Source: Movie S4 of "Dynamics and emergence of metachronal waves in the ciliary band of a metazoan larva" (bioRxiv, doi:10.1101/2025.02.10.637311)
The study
The authors hold single trochophore larvae of the marine annelid Platynereis dumerilii (24-34 hours post fertilisation) on a glass micropipette and film the prototroch, a ring of multiciliated cells just above the larval equator, at high speed. They measure ciliary beating around the ring, and test it with laser ablation and added serotonin.

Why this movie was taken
It belongs to the part on spontaneous, whole-body changes in ciliary activity; the text mentions no ablation or drug for this movie. One pipette-held larva is seen with the entire ciliary band in the imaging plane. Single greyscale panel, apparently transmitted light, with no fluorescent marker. The larva is about 150 µm across and individual cilia about 20 µm long. The band cells sit at 12 locations around the ring. The file opens with a title card. The printed clock is in seconds and reads 2.49 s in the last frame; recordings in the study were made at 100-500 frames per second, the rate for this one is not stated. Scale bar 20 µm.

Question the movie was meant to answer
How does ciliary activity around the band change over time, and is it alike at all positions?

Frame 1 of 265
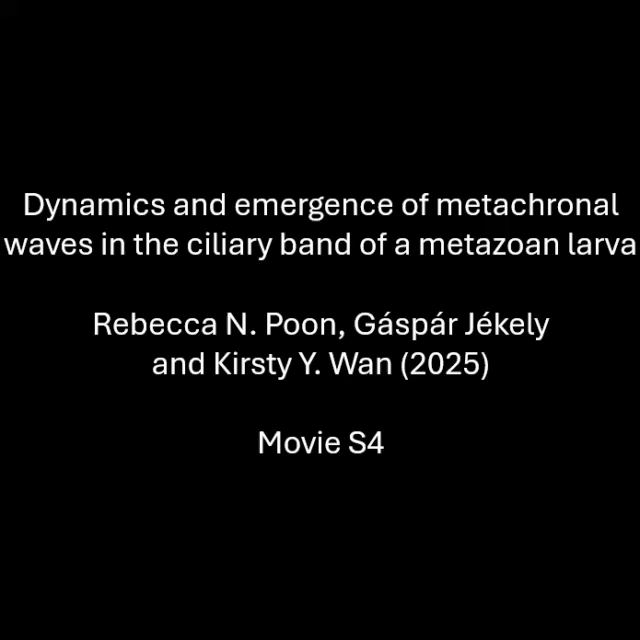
The prototroch is the swimming engine of the *Platynereis* trochophore: a ring of multiciliated cells, at 12 locations just above the equator, each carrying many cilia about 20 µm long. Within each cilium, dynein motors slide microtubule doublets to drive cyclic bending. When neighbouring cilia beat with a small, steady phase lag, the band carries a metachronal wave, and its combined strokes propel and rotate the larva.

The band is also under nervous control. Earlier work in this larva showed that cholinergic ciliomotor neurons trigger coordinated arrests of the whole band, while serotonergic neurons promote beating. Stops and restarts therefore probably let the larva adjust its depth in the water column.

Here the pipette replaces free swimming, so the entire ring can be followed while it changes activity spontaneously. If all positions stop or start together, a fast shared signal, probably neural, is likely; a change that creeps from cell to cell would point to local coupling, through the fluid or between the cells. Restarting from rest would also show how phase order builds up.

The larva's present state cannot be judged, because this frame is only the title card: no cilia are visible, so whether the band is beating or arrested remains open.

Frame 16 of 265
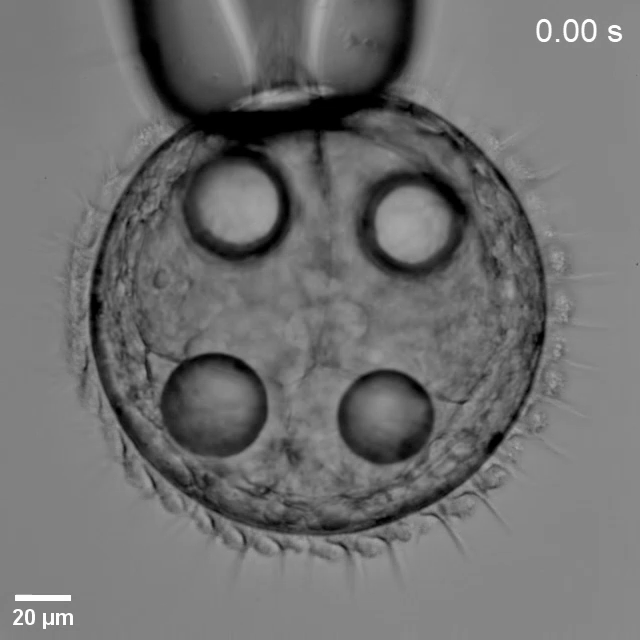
The larva's ciliary band is most likely already beating as the recording opens (0.00 s). Along the side opposite the pipette and up one flank, outstretched tufts alternate with curled, rounded clumps about every 15 µm, as expected if successive cilia are caught at successive phases of their stroke. With 12 cell locations around a roughly 500 µm circumference, each spans about 40 µm, so the repeat is finer than the cells. That favours a metachronal wave running within and across cells over one tuft per cell. A single instant cannot prove motion or give wave direction, and an arrested band might hold a similar posture.

The band does not look alike everywhere: on the opposite flank the cilia form a lower, less regular fringe, perhaps from weaker phase order or a slight tilt of the ring. The four large lipid droplets, maternal reserves in the yolky macromeres, probably fuel this non-feeding larva.

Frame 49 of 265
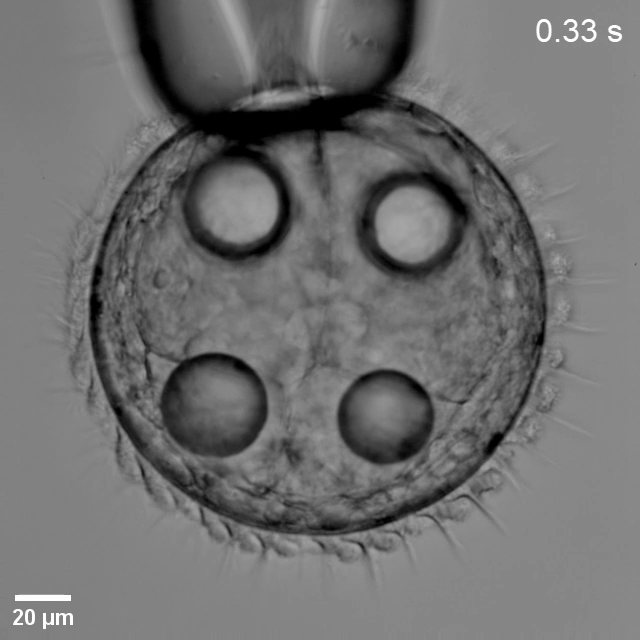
The larva's band is beating, which settles what the first instant could not. Between 0.00 and 0.33 s the body stays still in the pipette while the outstretched tufts travel steadily clockwise (as viewed) at about 130-150 µm/s with a repeat of roughly 15 µm. Neighbouring cilia therefore keep a phase lag while each goes on cycling, the signature of a metachronal wave, sustained by dynein-driven bending and probably by coupling through the fluid or by contact.

The flank with the lower fringe also carries a clockwise wave, less cleanly resolved, so that side is active too.

The wave is not one seamless train. It breaks every 40 µm or so, about one band cell, and the beat rate is nearly constant within a cell but steps from one cell to the next: mostly 9.4-10.8 beats per second, with extremes near 8.5 and 11.6 on the lower-fringed flank. Each cell seems to run its own wave in a shared direction, locked only loosely, if at all, to its neighbours. No position shows a clear stop, and nothing yet suggests a band-wide switch in activity.

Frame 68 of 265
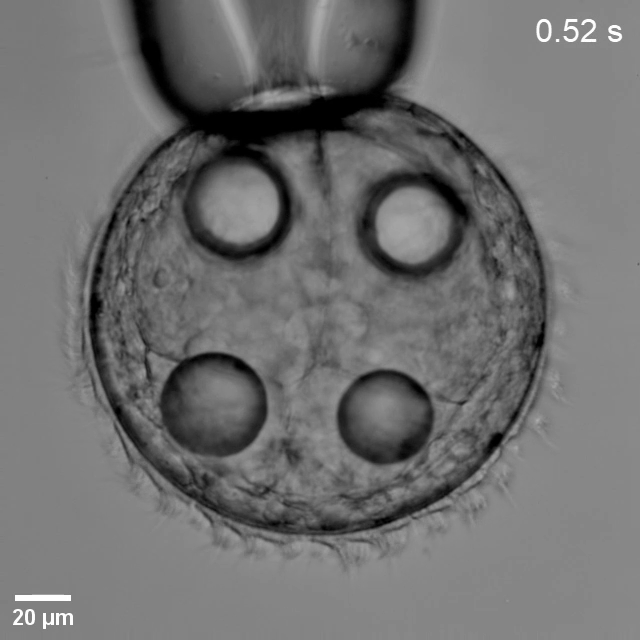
The larva's whole band is entering a coordinated arrest. The metachronal wave travels normally until about 0.47 s, then stalls within about 0.02 s in nearly every cell whose tufts can be followed. The tufts stand almost still for two or three hundredths of a second and then sink; by 0.52 s the rounded clumps and long tufts have given way to short, frayed wisps close to the body. The lipid droplets and body outline stay put, so the cilia themselves have stopped cycling and are folding down.

Widely separated cells stall together, with no front creeping round the ring. That favours a fast shared signal over coupling from cell to cell. In earlier work, cholinergic ciliomotor neurons triggered such arrests together with rising calcium in the ciliated cells (PMC5531833); that is the likely cause here, though no neural activity is seen.

Folding is slightly less uniform than the stall. Cilia on the orderly flank and near the pipette go down first, while those from opposite the pipette toward the lower-fringed flank follow about 0.04 s later. Whether the band stays arrested depends on whether this posture holds.

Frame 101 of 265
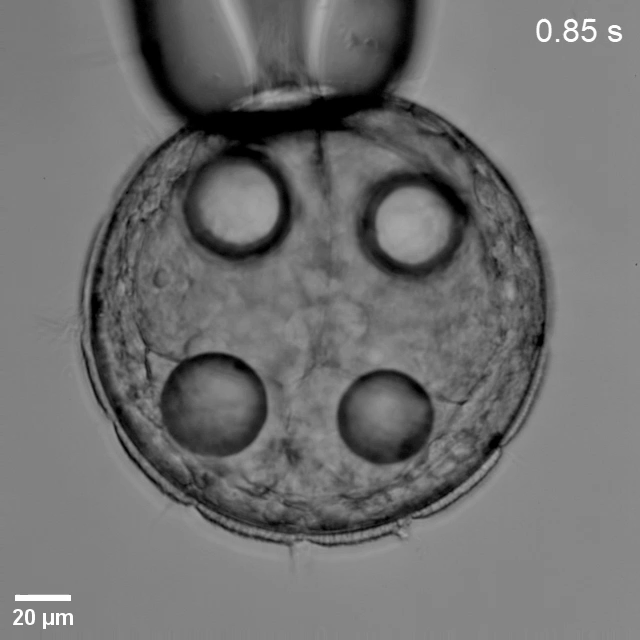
The band has now fully arrested. The last tufts fold away between 0.52 and about 0.63 s, so the uneven fringe in the previous note was an intermediate in closure. From 0.63 to about 0.73 s the posture holds, which a stroke in progress would not do. The cilia seem to lie packed against the surface as a finely striated rim, scalloped every 40 µm or so. That spacing matches one scallop per band cell, so each cell's cilia probably close as a unit. In earlier work, cilia of this larva stayed closed for as long as calcium in the cells kept rising, whatever its level, and resumed when it began to fall (PMC5531833). A shared calcium rise after cholinergic input is the likely cause here, though neither is visible.

From about 0.73-0.75 s a few cilia stir again. Fine cilia move on the lower-fringed flank, and a thin tuft lifts at one notch between scallops, reaching out by 0.79 s. It is down by 0.85 s, when others project at two further notches. Cilia at cell borders may therefore escape arrest first, while most of each cell's cilia stay closed. Whether this begins a restart is still open.

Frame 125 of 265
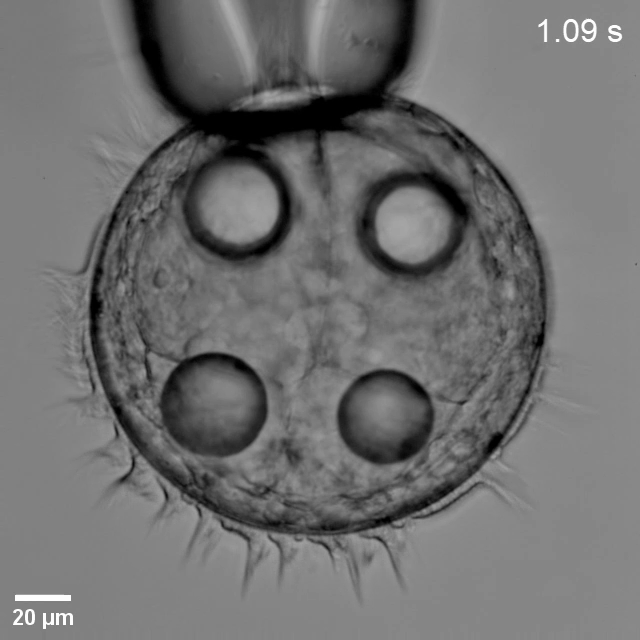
The band is leaving arrest cell by cell, so the stirring at the notches was the start of a restart. Between 0.89 and 0.97 s, cilia at the cell borders opposite the pipette and on the lower-fringed flank extend into long tufts while most of each cell's cilia stay closed. A bend then travels clockwise from each such edge through the closed rim at roughly 100 µm/s, while new tufts rise behind it.

The moving bend is not the only route. In two cells the rim also breaks open from about 0.98-1.0 s some 10 µm short of its far border, well before the bend arrives. Cilia can thus be released on their own, so a mechanical push from moving neighbours cannot be the whole explanation.

By 1.09 s these cells again carry tufts roughly 10-15 µm apart, so phase order is returning within the first strokes. The orderly flank, which had carried the clearest wave, now lags: its borders raise a few tufts only from about 1.0 s, and most of its cells remain closed. One cell high on the lower-fringed flank is also still mostly closed. In earlier work beating resumed when calcium began to fall (PMC5531833), so calcium may peak at different times in different cells, though it is not seen.

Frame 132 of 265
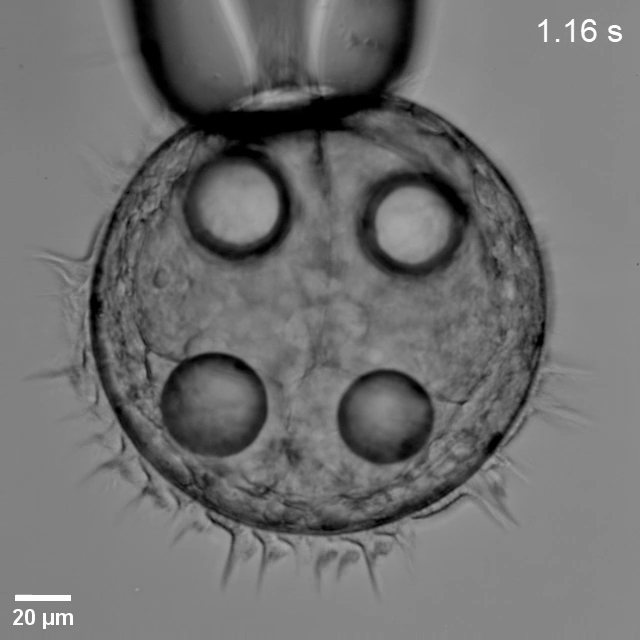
The restart is spreading through the closed cilia of each cell rather than switching them on together. At three separated edges, one opposite the pipette and one on each flank, the bend marking the limit of the closed rim advances clockwise by about 5-7 µm in 0.07 s. The first cell to stir on the lagging, orderly flank is now being opened this way too: its rim shortens while fresh tufts and curled cilia appear behind the bend. A shared direction fits a fixed stroke polarity, with each moving cilium probably helping release the next through contact or fluid drag once inhibition eases.

Behind these fronts, outstretched tufts shift clockwise at roughly 100 µm/s, the same direction as before the arrest, and curled clumps reappear between them opposite the pipette. The first strokes are slow: successive tufts pass a given point about 0.13 s apart, or 7-8 beats per second, against 10-11 for the same cells before the arrest. The machinery has therefore not yet regained its full rate. The orderly flank nearer the pipette still shows almost no cilia, so recovery remains uneven, unless those cilia lie out of plane.

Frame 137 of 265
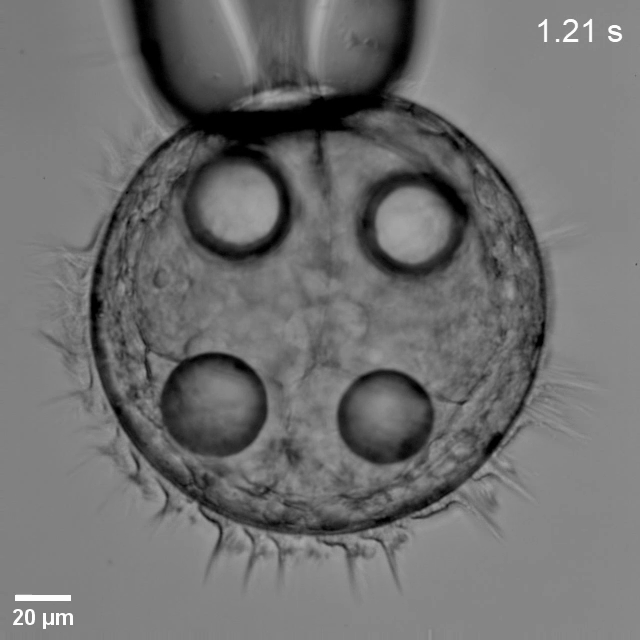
The restart is reaching the still-silent part of the orderly flank. Nearer the pipette, where almost no cilia showed, a slender tuft rises between about 1.18 and 1.21 s. Those cilia were therefore probably still arrested rather than permanently out of plane. The tuft stands at a cell border, with a bare stretch beside it where that cell's rim is still closed.

It is the latest in a series. Borders along this flank have released one after another toward the pipette, about 0.1 s per cell and against the direction of the wave: first opposite the pipette at about 0.86 s, then at roughly 1.0, 1.07 and 1.17 s. Moving cilia pushing their downstream neighbours would not give this order; inhibition that lifts later nearer the pipette could, as could a signal passed between cells.

In the first of the lagging cells the opening continues, its bend moving another 4-5 µm clockwise. Opposite the pipette, several outstretched tufts shift clockwise together by 6-7 µm in 0.05 s while the curled clumps between them shrink towards the surface. Beats there now follow each other at about 9 per second, so the early cells are speeding up while late ones are still opening.

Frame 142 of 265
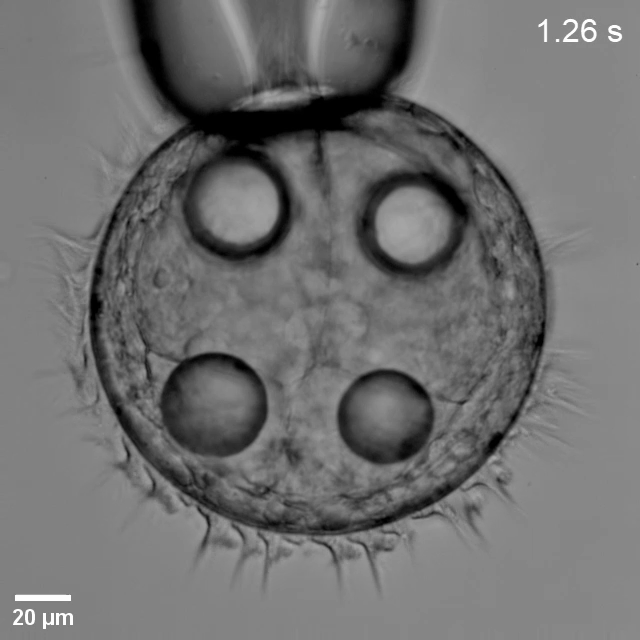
The larva's band is consolidating its wave while the slowest cells open. In the first of the lagging cells on the orderly flank the bend advances another 4-5 µm clockwise between 1.21 and 1.26 s, leaving only a short closed rim, and new curled clumps appear behind it. Nearer the pipette, the slender tuft spreads into a fan. That fan is the leading edge of its own cell, whose smooth closed rim beside it is the stretch that still looks bare; this cell is opening clockwise like the others, only later. High on the lower-fringed flank another cell is still only part open, its bend also moving clockwise.

Opposite the pipette, the outstretched tufts keep travelling clockwise by about 4-7 µm, or roughly 80-140 µm/s. Most sit 10-15 µm apart, but an interval of about 23-25 µm separates two groups of tufts. It straddles the notch between two cells, where one cell's wave ends and the next cell's begins. Cell-sized breaks of this kind were present before the arrest, so the interval probably marks the ordinary border between two waves rather than damage left by the restart.

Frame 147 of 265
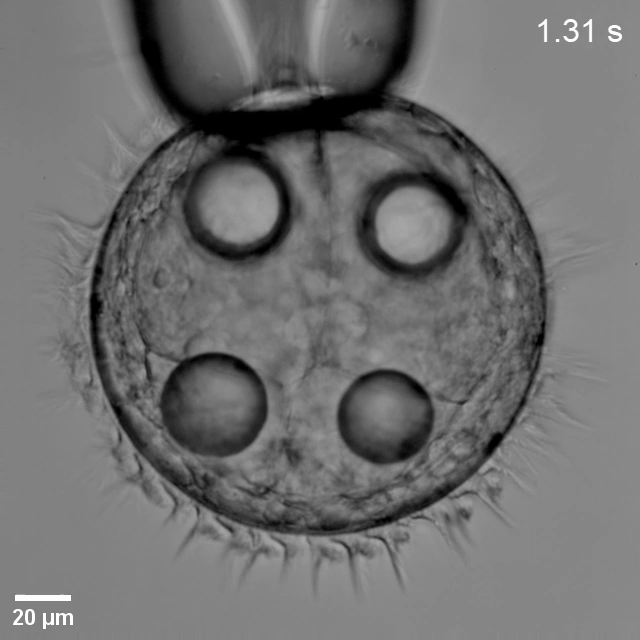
The band's travelling wave is gaining pace, and a new stroke crosses the cell border opposite the pipette. The outstretched tufts there move about 7-9 µm clockwise in 0.05 s. From about 1.28 s the first cilia of the downstream cell rise beside the border, and by 1.31 s they form a separate tuft, so the wide interval fills. This is probably the next wave starting in that cell, as it does once every beat, rather than cilia being drawn into step. A single half-beat cannot show whether the two cells share a phase.

Five neighbouring tufts now sit about 12-16 µm apart, though another interval of about 20 µm remains. Tufts in these cells follow one another at about 9-10 beats per second, up from 7-8 in the first strokes, so beating is probably still speeding up as inhibition fades.

Recovery remains uneven. On the orderly flank the fan persists and a few fine cilia now appear nearer the pipette, while the closed rim beside the fan shortens slowly. The half-open cell on the lower-fringed flank also goes on opening.

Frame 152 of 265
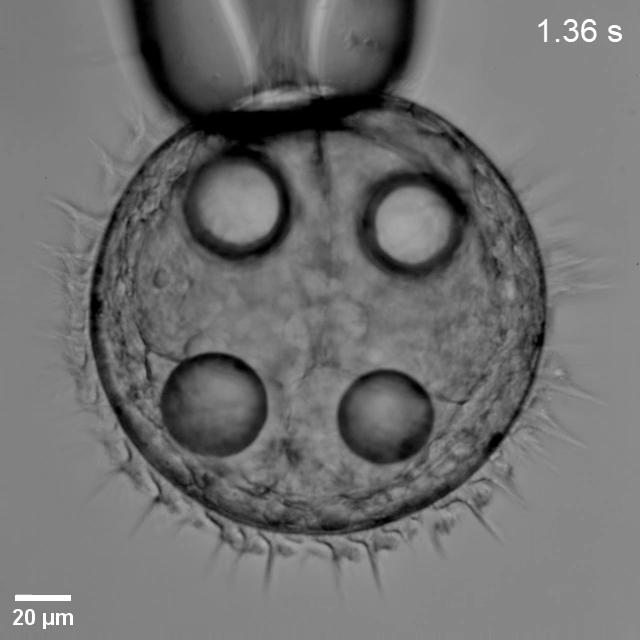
The band's wave is running steadily, and opposite the pipette the interval at the cell border has opened again. The outstretched tufts there move another 6-8 µm clockwise in 0.05 s, about 120-160 µm/s. The tuft that ended one cell's wave has sunk at the border and the tuft just beyond it has moved on into the next cell, leaving low, curled cilia across about 25 µm. A similar interval stands one cell upstream, again across a notch.

With about 10 beats per second, 0.05 s is half a stroke, so cilia that were up at 1.31 s should be down now. The reopening is therefore what ordinary beating predicts, and it does not show that the cilia lost their phase.

On the orderly flank, extended tufts shift clockwise by up to 9 µm, and more fine cilia reach out between the fan and the pipette. Recruitment there continues, though part of the rim beyond the fan is still closed and looks bare.

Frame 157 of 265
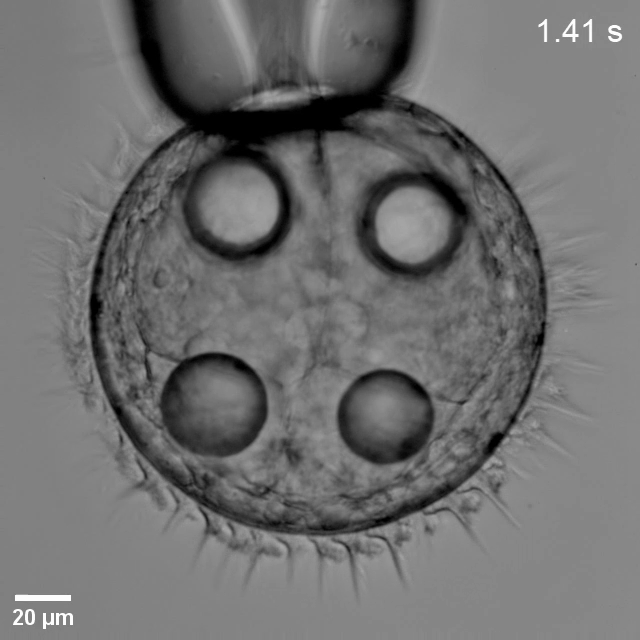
The wave continues at an unchanged pace while the last closed cells open. Opposite the pipette, outstretched tufts move about 6-8 µm clockwise in 0.05 s, still about 120-160 µm/s. A tuft again stands on each side of the cell border by 1.41 s, leaving spacings there of about 10-15 µm. Tufts last stood here around 1.31 s, so the return after about 0.1 s fits one full beat at close to 10 per second. One cell upstream an interval of roughly 25-30 µm is open across the next border. The two borders are at different points of their cycle, as expected if each cell keeps its own phase.

On the orderly flank the fan broadens as the bend moves clockwise through its cell, so the bare, closed stretch is shrinking towards the neighbour that already beats. On the lower-fringed flank the slowest cell is almost fully open as well, nearly half a second after it began. Release from arrest is therefore probably nearing completion on both flanks.

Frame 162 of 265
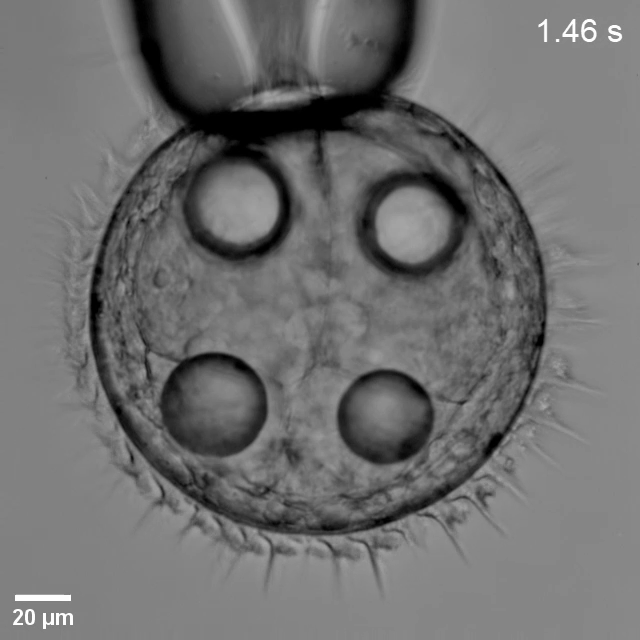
The band keeps a steady travelling wave, and its breaks stay at the cell borders. Opposite the pipette the main tufts move another 6-9 µm clockwise in 0.05 s, while the tuft that had completed the spacing at 1.41 s sinks by 1.46 s, again leaving about 25 µm across that border. Up, down, up and down over successive half-beats is simply the cilia beating at nearly 10 per second. The interval one cell upstream, about 25-30 µm, is also still open across its own notch. The tufts on either side travel, but the break itself stays with the border. Cilia within a cell therefore keep step better than cilia of neighbouring cells.

On the orderly flank, the dense fan resolves into separate tufts, and cilia now stand in the formerly bare stretch as the last of that cell's rim opens. Those cilia have probably joined the wave, whose tufts move clockwise there by a similar 7-9 µm. The slowest cell on the lower-fringed flank has also finished opening, at about 1.45 s.

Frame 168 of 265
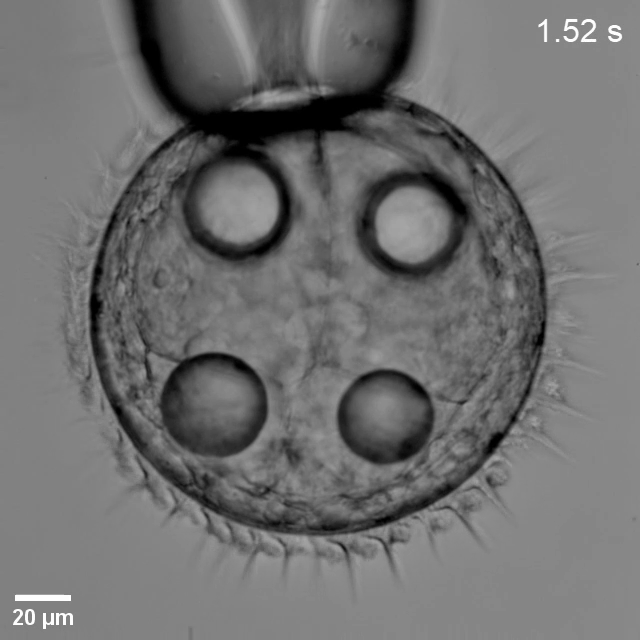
The band now carries an evenly spaced wave opposite the pipette, because tufts happen to stand beside both cell borders at once. Established tufts there move about 7-8 µm clockwise in 0.06 s (roughly 120-130 µm/s), so the wave keeps its pace. By 1.52 s both wide intervals are divided, leaving about eight tufts 11-15 µm apart with curled clumps between them.

The two intervals lie roughly 40 µm apart, one band cell, and coincide with the notches seen between scallops during the arrest. The breaks therefore sit where one cell's cilia meet the next. Even spacing needs neighbouring cells to match in phase; since their beat rates already differed before the arrest, this match may be only momentary.

On the orderly flank, long tufts and finer cilia now occupy the formerly bare stretch, and cilia beside the pipette have begun to move from about 1.4-1.5 s, so release there looks nearly complete.

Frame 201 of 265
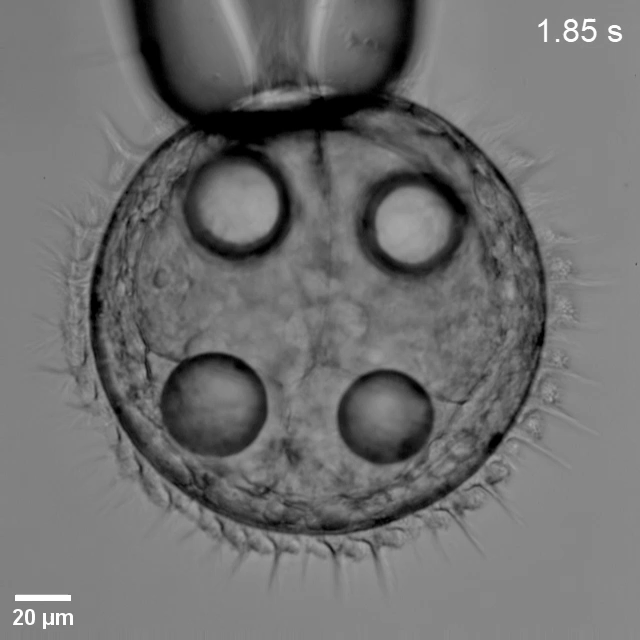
The band has settled into sustained beating, with no sign of a second arrest. Between 1.52 and 1.85 s no cell returns to the closed, striated rim, and outstretched tufts keep alternating with curled clumps opposite the pipette and up the adjoining flank. Each cell that can be followed clearly beats at a nearly steady rate, about 10 per second in the two cells opposite the pipette and about 9.1 in the neighbour toward the orderly flank. These cells have regained most of their earlier rate and are no longer clearly accelerating.

Spacing is uneven again where those cells meet: most tufts stand 10-16 µm apart, but an interval of 20-30 µm at that border holds mainly curled cilia. With rates differing by about one beat per second, neighbouring cells drift through a full cycle relative to each other in about a second, so an even pattern across the border cannot last. The mismatch probably reflects weak coupling between cells rather than recovery that is still incomplete.

Both flanks now carry extended cilia close to the pipette, so release from arrest looks essentially band-wide, although wave quality still differs by position.

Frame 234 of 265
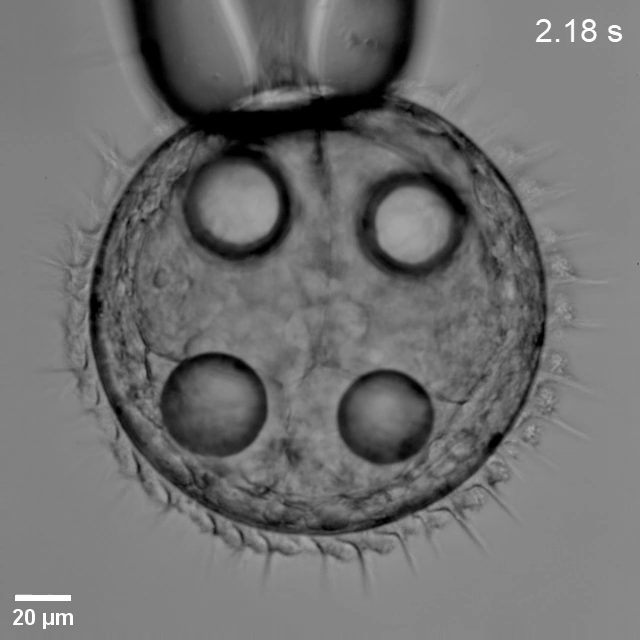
The band remains in sustained beating: from 1.85 to 2.18 s no cell folds its cilia back into the closed, striated rim, and outstretched tufts and curled clumps keep exchanging places on both flanks and opposite the pipette. Any shared inhibitory input has probably stayed off, so the arrest was a brief pause of a few tenths of a second within ongoing activity.

The interval toward the orderly flank is now divided by a new tuft, leaving spacings there of about 15-20 µm. The cells on either side still beat at different rates, about 9.2 and 10.2 per second, so this is one phase of a slow slip between them and not lasting entrainment.

The flank opposite the orderly one again carries a lower, less regular fringe, as it did before the arrest. This flank includes some of the first cilia to stir, so late release cannot explain its look; the orderly flank was the one that lagged overall. A lasting local difference in beating or a slight tilt of the ring fits better. Its cilia still carry a clockwise wave, and one cell there is consistently the slowest, at about 7-8 beats per second both before and after the arrest.

